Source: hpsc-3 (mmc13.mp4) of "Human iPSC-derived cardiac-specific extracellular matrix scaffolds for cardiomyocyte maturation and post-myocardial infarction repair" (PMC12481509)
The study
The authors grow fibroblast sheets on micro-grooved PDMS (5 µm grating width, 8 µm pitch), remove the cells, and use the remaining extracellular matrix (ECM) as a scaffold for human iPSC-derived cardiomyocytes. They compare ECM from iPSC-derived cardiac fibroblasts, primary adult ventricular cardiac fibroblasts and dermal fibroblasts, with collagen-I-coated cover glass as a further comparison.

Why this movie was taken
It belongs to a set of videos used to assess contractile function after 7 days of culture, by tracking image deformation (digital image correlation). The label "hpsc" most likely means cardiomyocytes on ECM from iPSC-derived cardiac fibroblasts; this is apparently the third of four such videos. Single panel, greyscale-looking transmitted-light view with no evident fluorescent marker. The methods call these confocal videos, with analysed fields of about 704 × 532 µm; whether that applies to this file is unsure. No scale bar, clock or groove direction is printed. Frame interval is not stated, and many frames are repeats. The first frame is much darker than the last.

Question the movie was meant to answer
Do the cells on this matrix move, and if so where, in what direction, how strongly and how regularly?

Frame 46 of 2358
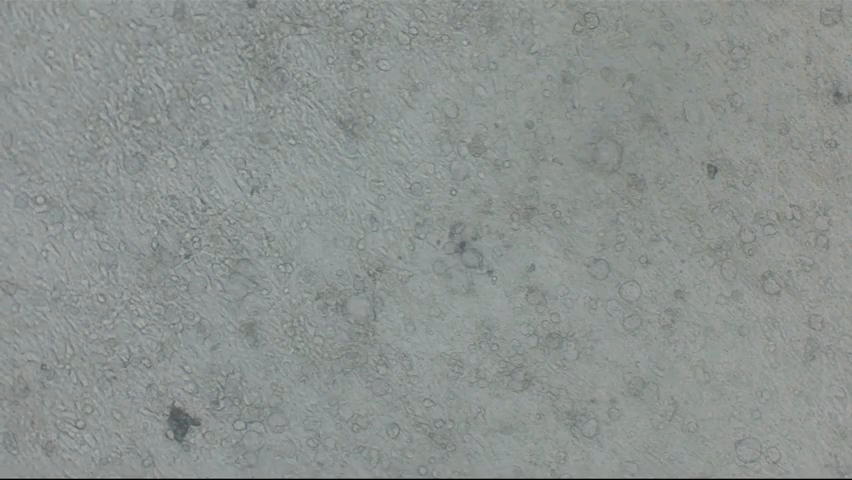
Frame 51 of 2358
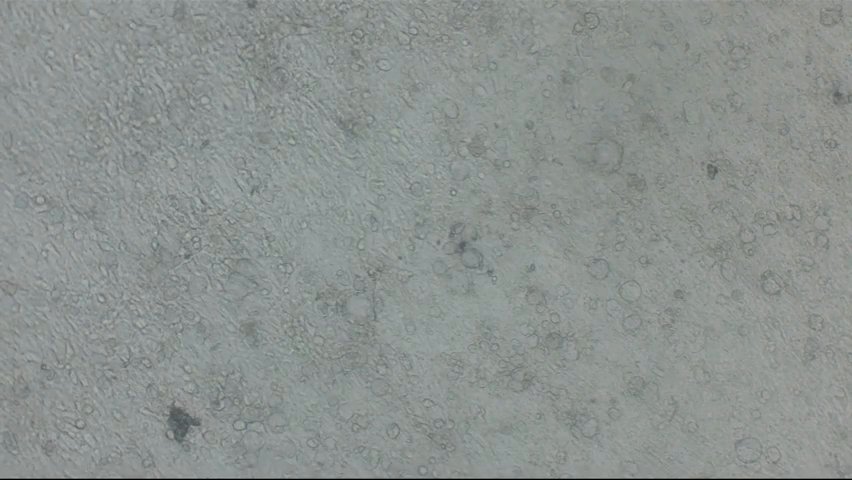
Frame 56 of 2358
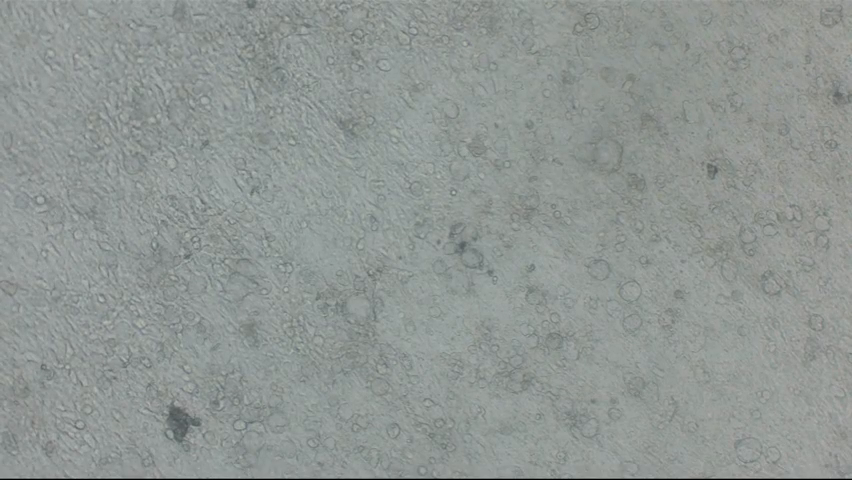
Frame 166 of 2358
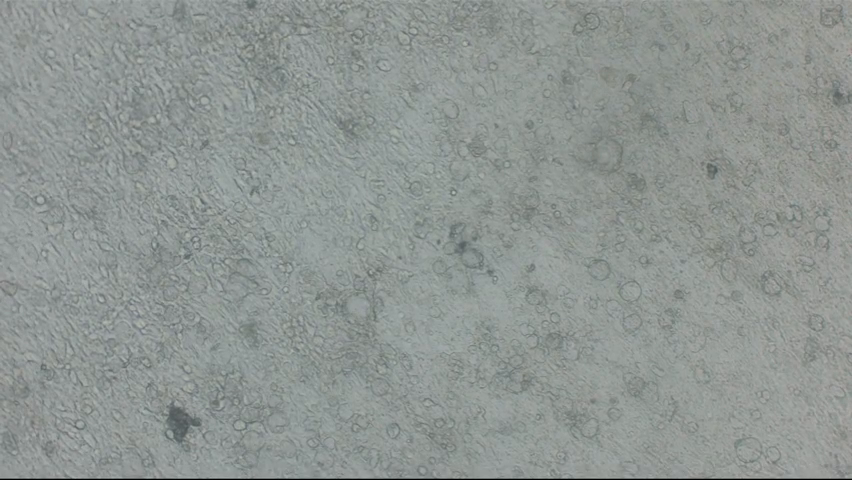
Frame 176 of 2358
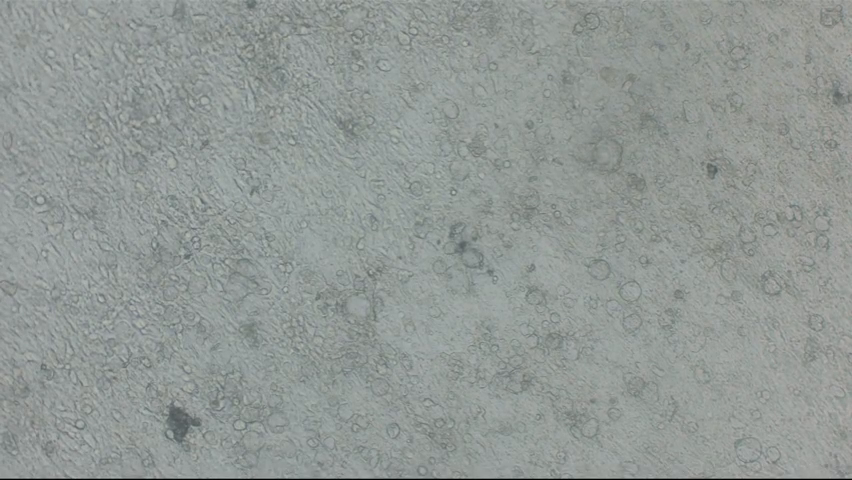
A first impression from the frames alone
The pull does not follow the visible grain of the layer. The matrix was made on grooves so that it would align cardiomyocytes, and a shared slanted grain is visible across the field, clearest between the rings on the sparser side. Tracking in the notes finds that displacement converges on bands running roughly with this grain. Shortening inside the bands is no stronger along the grain than across it, and in mid-field it runs nearer across. Aligned myofibrils would be expected to shorten mostly along their own axis. Possible explanations are that the grain is matrix or residual topography while the myofibrils are disorganised; that stiff aligned fibres resist shortening along their length, so the layer yields across them; or that a second cell layer lies over the grain. The grain is seen in the frames, the strain comes from the notes' tracking, and the mechanisms are inference. The groove axis is unknown.

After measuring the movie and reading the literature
Two heart-cell bands squeeze across their grain
In one film of beating human heart cells on aligned matrix, two long bands lying along the visible grain narrow sideways at each beat more than they shorten lengthwise, but the rest of that field and two sibling films with an equally clear grain show no such preference.

What decides the cause could not be tested: the film has no sarcomere stain, groove axis or focal stack. What follows is sound as a measurement and open as to mechanism.

The cells beat regularly on a layer whose grain runs down to the right at 43 degrees. Forty beats, each tracked against its own rest frames, gave nearly the same motion map. Where the layer draws together it shortens by 0.68% along the grain and 1.12% across it, in 20 of 20 held-out beats. Striped texture could hide motion along the stripes, but synthetic motion was recovered at 98 to 100% in both directions.

The effect belongs to two bands, not to the field. Both lie within 5 degrees of the grain and shorten about 1.5 to 1.6% across and 0.4 to 0.6% along. Without them the difference is 0.10 percentage points, with an interval of -0.15 to 0.34. A second tracker agrees strongly for band 1 and only weakly for band 2. Band 1 is drawn in from both sides; band 2 is pulled mainly from one.

Of five other films opened, none shows narrowing across the grain. The two with an equally strong grain, hpsc-1 and hpsc-2, move more along the grain than across it, which speaks against a general claim that the pull ignores the grain. Their converging spots nevertheless shorten about equally both ways, as on collagen.

I prefer uneven contraction in a connected sheet. If neighbours pull together and the edges are held, average shortening must be small and the strain map shows only where some patches win. A band held at its ends can then narrow more easily than shorten. This is inference. It fits band 2 well. It does not fully explain band 1, since fibres pulling only lengthwise should not draw both flanks in, so crosswise or layered myofibrils may contribute. An optical contribution is not excluded, because converging zones darken slightly, but motion far outside band 1 argues against it as the whole cause. Stiff matrix alone predicts the effect in the aligned siblings, where it is absent.

The paper shows aligned matrix, aligned myofibrils and anisotropic conduction, and plots strain size with no difference between matrices, but it gives no strain direction. Regional heterogeneity on patterned cultures is already reported (PMC12141862). What is left as new is two bands in one field. The decisive test is alpha-actinin staining where strain has been mapped.

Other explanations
1. Locally disorganised, crosswise or multilayered myofibrils giving active tension across the grain, about 30%. For: two-sided inward pull on band 1; many round cells over the layer. Against: band 2 is one-sided; stained fields in the paper show aligned myofibrils, though in other fields. Untested.
2. Optical or out-of-plane change, about 8%. For: converging zones darken (brightness change vs divergence r 0.72) and gain slight fine detail (+0.022 vs -0.018 log units). Against: inward displacement reaches 70 px from band 1 on one side, and compression alone would raise texture density. Not excluded.
3. Stiff aligned matrix resisting lengthwise shortening, about 7%. For: the scaffold is aligned (Fig. 1B). Against: predicts the effect in hpsc-1 and hpsc-2, 0 of 2 show it.
4. Tracking bias from striped texture, about 2%: synthetic recovery excludes a bias this large.
5. Grain is static substrate topography, about 3%: no groove-pitch peak and grain-textured areas move with the beat. A static component was not separately tested.

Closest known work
PMC12141862 (passages opened) is the nearest opened paper: DIC of hiPSC-CMs on micropatterns, second principal strain as contractile strain, displacement direction compared with the pattern, regional heterogeneity with some areas near zero strain. Different: displacement anisotropy above 4 along the pattern; no across-grain bands in the passages read. What is left as new: strain resolved along and across the local grain, and two grain-parallel bands that narrow across it.
PMC9299844 (opening only): hiPSC-CM monolayers on rigid substrates give multiphasic contraction through cell-cell and cell-substrate mechanics; no grain comparison in the opening.
PMC6895104, PMC6004416, PMC13216349 (openings only): DIC strain of beating tissue; principal contraction angle on threads; myofibril networks with local deviation up to 30 degrees and shear. Not opened, so overlap cannot be ruled out.

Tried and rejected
Texture bias (rejected). Beat-to-beat noise (rejected). Drift, about 0.5 px over the film, removed by per-beat references. A timing artefact (across exceeds along from two stored frames before peak to three after; small or reversed only at lag -3). Groove-pitch spectral peak: none; a feature near 3 px in some films is probably sampling or compression. A field-wide across-grain effect: rejected once the two bands are removed. First tracking run returned nothing and was rerun. One rest-to-rest pair gave strain sd 0.0026-0.0034, not negligible beside 0.007-0.009 at peak for a single unaveraged pair; one frame may be in late relaxation. Not opened: hDF and the remaining pri and collagen films.

